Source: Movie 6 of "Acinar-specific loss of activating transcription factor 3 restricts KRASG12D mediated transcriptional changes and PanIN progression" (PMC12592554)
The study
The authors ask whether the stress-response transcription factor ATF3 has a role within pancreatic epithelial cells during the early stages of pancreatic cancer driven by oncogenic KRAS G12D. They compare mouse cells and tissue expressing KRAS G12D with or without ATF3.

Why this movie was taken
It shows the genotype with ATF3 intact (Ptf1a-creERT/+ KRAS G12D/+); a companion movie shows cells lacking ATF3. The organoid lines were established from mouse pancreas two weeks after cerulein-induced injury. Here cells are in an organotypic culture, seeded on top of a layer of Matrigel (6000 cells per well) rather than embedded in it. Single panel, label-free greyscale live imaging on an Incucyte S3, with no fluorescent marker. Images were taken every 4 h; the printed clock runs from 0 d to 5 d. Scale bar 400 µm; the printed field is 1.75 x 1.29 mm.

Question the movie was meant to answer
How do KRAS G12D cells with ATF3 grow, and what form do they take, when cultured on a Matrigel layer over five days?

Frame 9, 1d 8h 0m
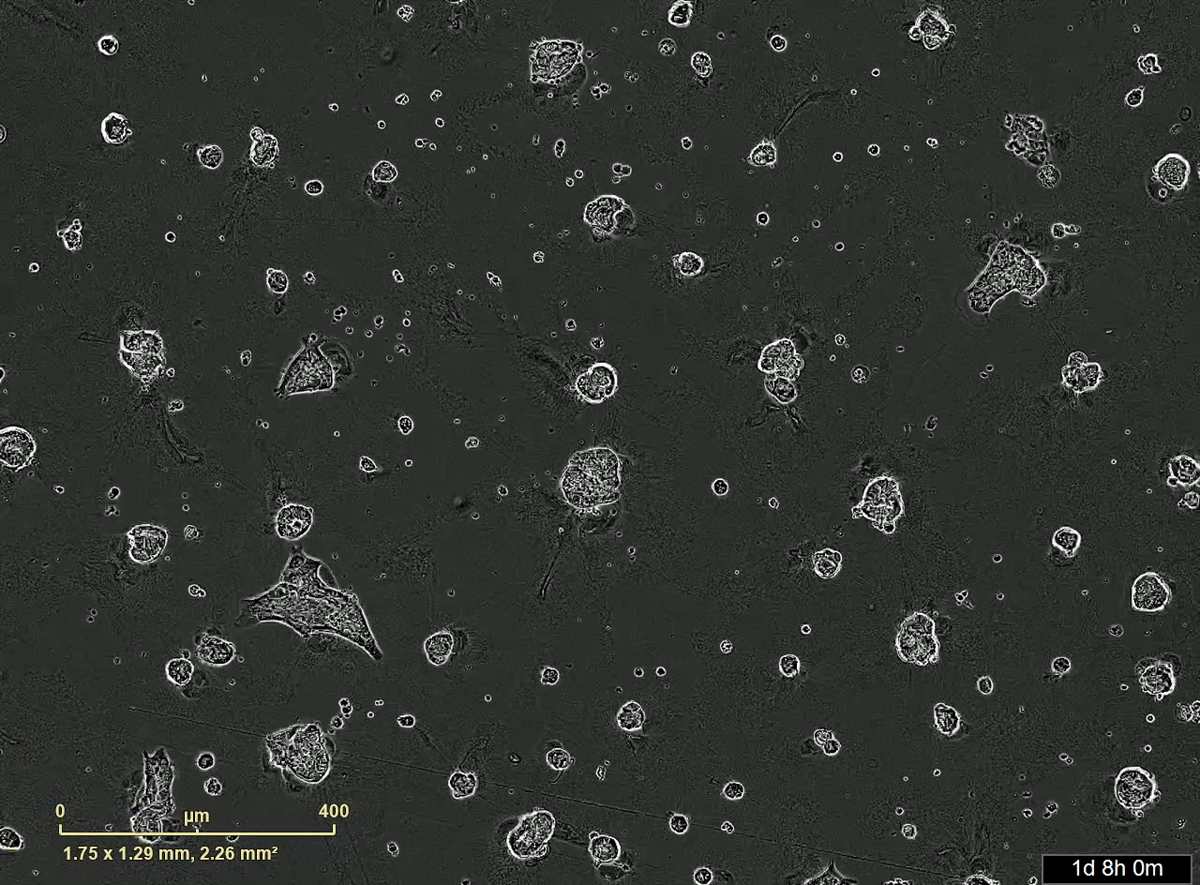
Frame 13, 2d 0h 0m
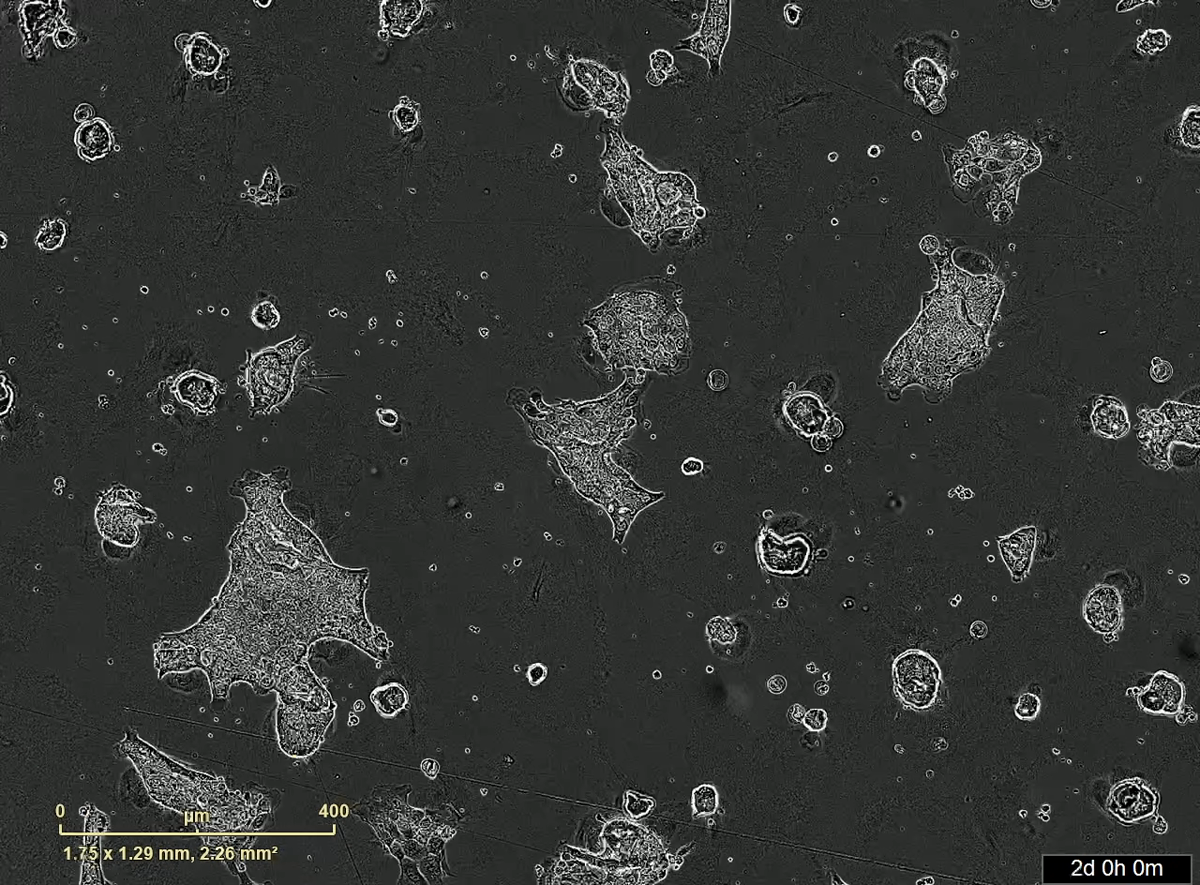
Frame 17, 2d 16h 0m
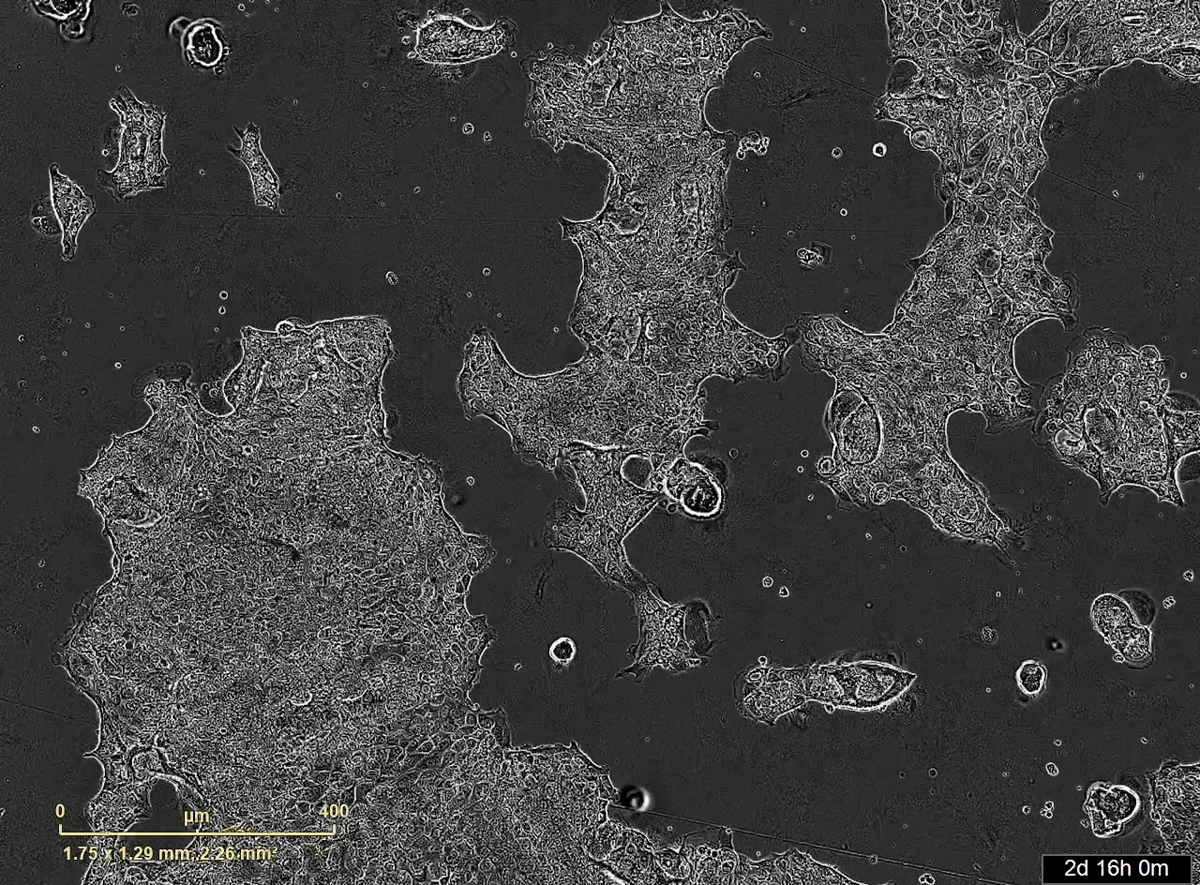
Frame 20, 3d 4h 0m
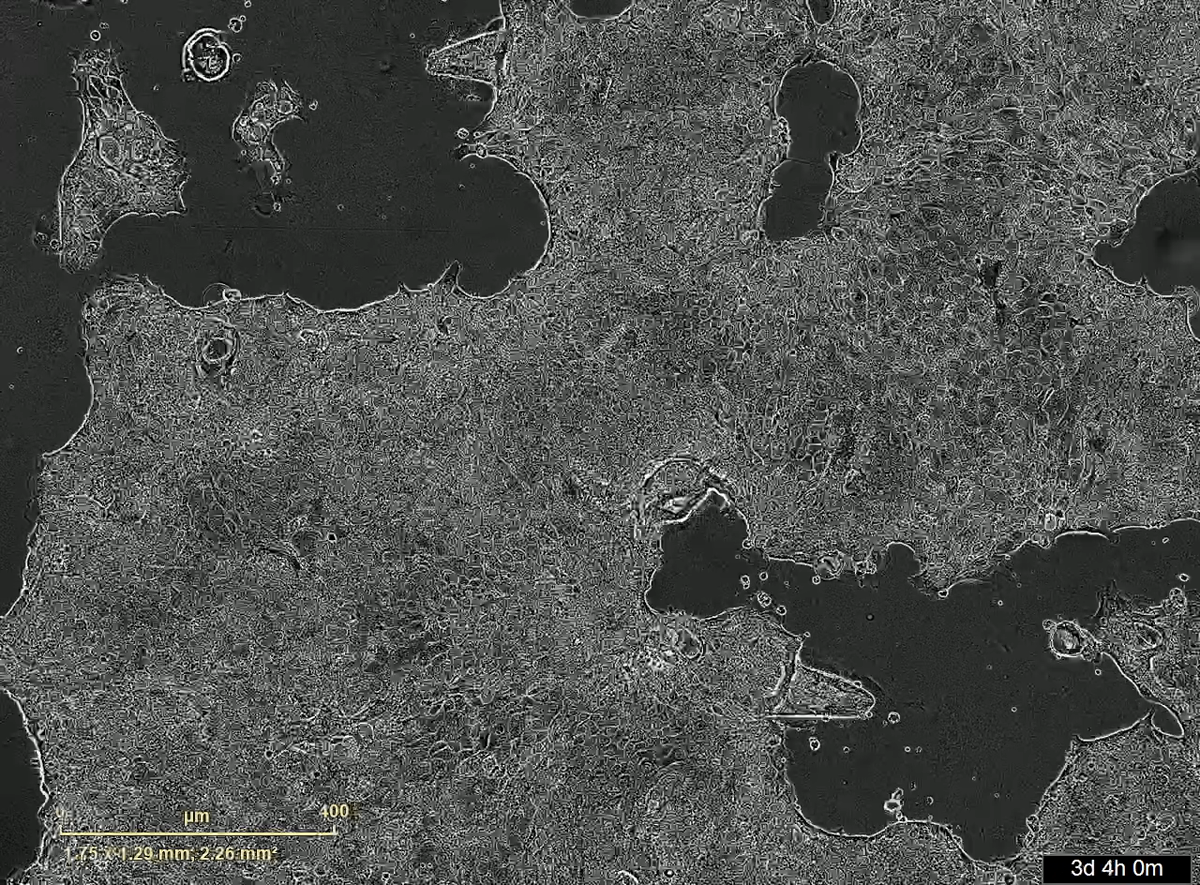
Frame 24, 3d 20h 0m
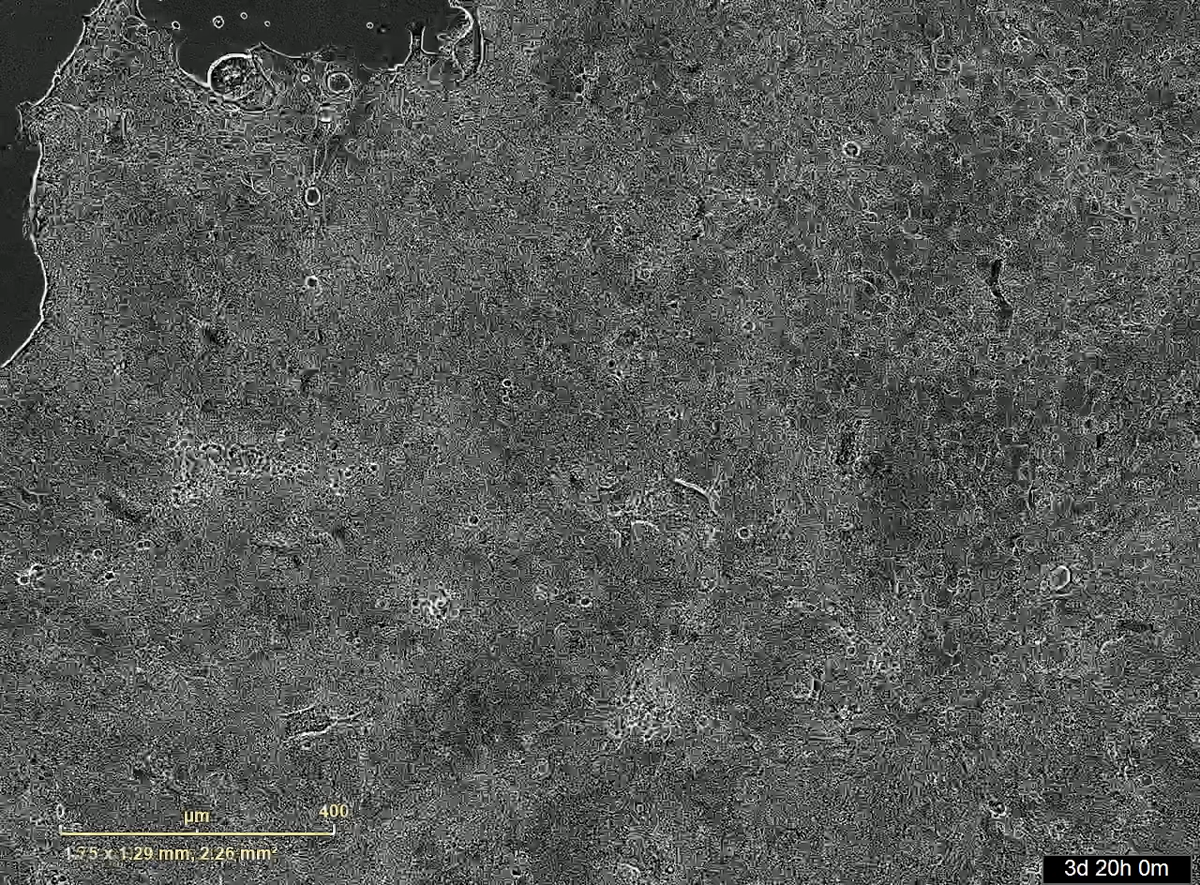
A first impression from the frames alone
Nearly the whole population switches from rounded clusters to a wetting-like cohesive sheet on Matrigel. Seen: clusters stay compact for about a day, then flatten at different times into concave-edged islands that fuse and cover about 97% of the field by 3d 20h. No obvious single-cell dispersal appears. Established: epithelial organoids on basement-membrane gel often remain spheroids, and cell aggregates can undergo a wetting-like transition when substrate adhesion and traction overcome cohesion and surface tension. Inference: the KRAS G12D cells with ATF3 cross that balance while keeping junctions, so the state looks like collective spreading and not full EMT. The earlier notes report that the companion line without ATF3 stays mostly as spheroids, so ATF3 may set the threshold through integrin, matrix-remodelling or contractility genes. Matrigel thinning that exposes stiff plastic could produce the same switch.

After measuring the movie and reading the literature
Rounded pancreatic clusters flatten into one sheet
In one film, mouse pancreatic cells with mutant KRAS and working ATF3 flatten from small balls into a joined sheet that fills the field in about four days, as the paper itself reports; whether this is wetting, and whether ATF3 or a thin gel causes it, was not tested.

What could not be tested comes first. The files hold no side view, traction, gel thickness, cell-cycle marker or ATF3 rescue. My attempt to compare plate scratches automatically failed on the scratch I could see. Wetting, plate contact and an ATF3 threshold therefore remain ideas.

What is seen, in one film of one field, is cohesive spreading. KRAS G12D cells with ATF3 start as scattered rounded cells and clusters. One cluster is already flat and angular by 20-24 h, earlier than the finding states. Others follow, join into concave-edged islands and close the field. Coverage at 3d 20h is 93.5-97.5% depending on the mask. Sheet fronts advance at a median near 6 um/h.

The boldest phrase, 'nearly the whole population', is narrowed by counts: 6 of 46 objects are large islands at 1d 16h and 9 of 40 at 2d. Several clusters flatten independently, but much of the field is filled as islands grow, fuse and take in neighbours. I did not follow each cluster's fate.

The ATF3-null film stays mainly round but is not free of the behaviour. From about 4d 4h-4d 8h some organoids form spiky skirts and fuse, giving about 7 flat patches by eye at day 5 beside 45 segmented objects. Once flat, one null group enlarges 1.3-fold in 12 h, partly by merging, whereas two ATF3-intact islands enlarge 2.7- and 3.3-fold. That is later and slower, which largely agrees with the authors, though growth is not zero.

The surface may matter. Straight hairlines stay fixed and sharp beside the cells in the ATF3-intact film at the frames viewed from 1 to 16; I infer plate scratches under a thin gel. Flat islands also appear in embedded cultures of both genotypes, in one case near a visible dome edge. Against this, lines could lie in the gel, and clusters beside gel streaks can stay round in both films. Thin gel would not by itself explain the genotype difference, which the authors report from at least three lines each.

An integrin threshold set by ATF3 is not supported: several integrin genes tend to be higher in null lines.

The paper already reports the switch, the contrast with null cells, and unchanged E-cadherin. Active wetting of carcinoma spheroids is known elsewhere (PMC12442610). What is left is kinetics and a caution about gel depth.

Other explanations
1) Active wetting on intact Matrigel with an ATF3-set threshold: about 15%. For: cohesive 3D-to-2D form (as in PMC12442610). Against: no mechanical measurement; the same flat shape arises in null organoids; integrin genes in Fig 5A tend to be higher, not lower, in null lines. 2) Line or well difference (gel depth, density, allele dose) rather than ATF3: about 20%, can coexist with the favoured view. For: n=1 film each; start mask coverage 0.084 versus 0.153; one of three ATF3-intact lines has higher KRAS G12D transcript; Fig 5C overlaps, P=0.22. Against: authors report at least three lines per genotype. 3) A few founders fill the field rather than a population switch: contributes strongly; pure form about 5%. For: 6 of 46 and 9 of 40. Against: several separate clusters flatten. 4) Full EMT/scatter: under 5%; sheets stay cohesive and E-cadherin is not different. 5) Splice, focus or display artefact: under 1%; fronts progress frame by frame.

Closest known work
Nearest is the source itself, PMC12592554 (opened): same cells, film and switch. Left as new: only kinetics (front about 6 um/h, onset 20-24 h) and a caution about gel depth. PMC12442610 (opened, passages): RAB5A drives cohesive active wetting of breast carcinoma spheroids with side views and traction; same form, different tissue, trigger and substrate. PMC13047250 (opened, passages): murine PDAC cells are compact spheroids in Matrigel and branched in collagen, dependent on Arp2/3; matrix controls form, embedded rather than on top. Abstract only: PMC11908352 (IRSp53 and active wetting), PMC11696905 (EpCAM/Trop2 and cohesive spreading). The cited Zeeberg organotypic method was not found.

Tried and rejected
Coarse mask overstates early coverage (0.23 at frame 1); replaced by a check. Rim-brightness 'flat' classifier fails after frame 19 and counts debris; not used. Radon line search gave no output; faster scan did not return the visible scratch as its top hit, so no statement is made about scratches in the APK film. My first draft compared null founders from frame 26 (about 58k um2, still mostly rounded) to frame 31 (120k); that mixes flattening with growth and is withdrawn. After flattening, the null group goes 91k, 103k, 107k, 120k um2 over frames 28-31 (1.3-fold in 12 h, including a small bridge and merging), against 3.3-fold (frames 7-10) and 2.7-fold (frames 10-13) for two ATF3-intact islands. This speaks against equal spreading and partly supports the authors' statement that null 2D cells do not continue to grow.

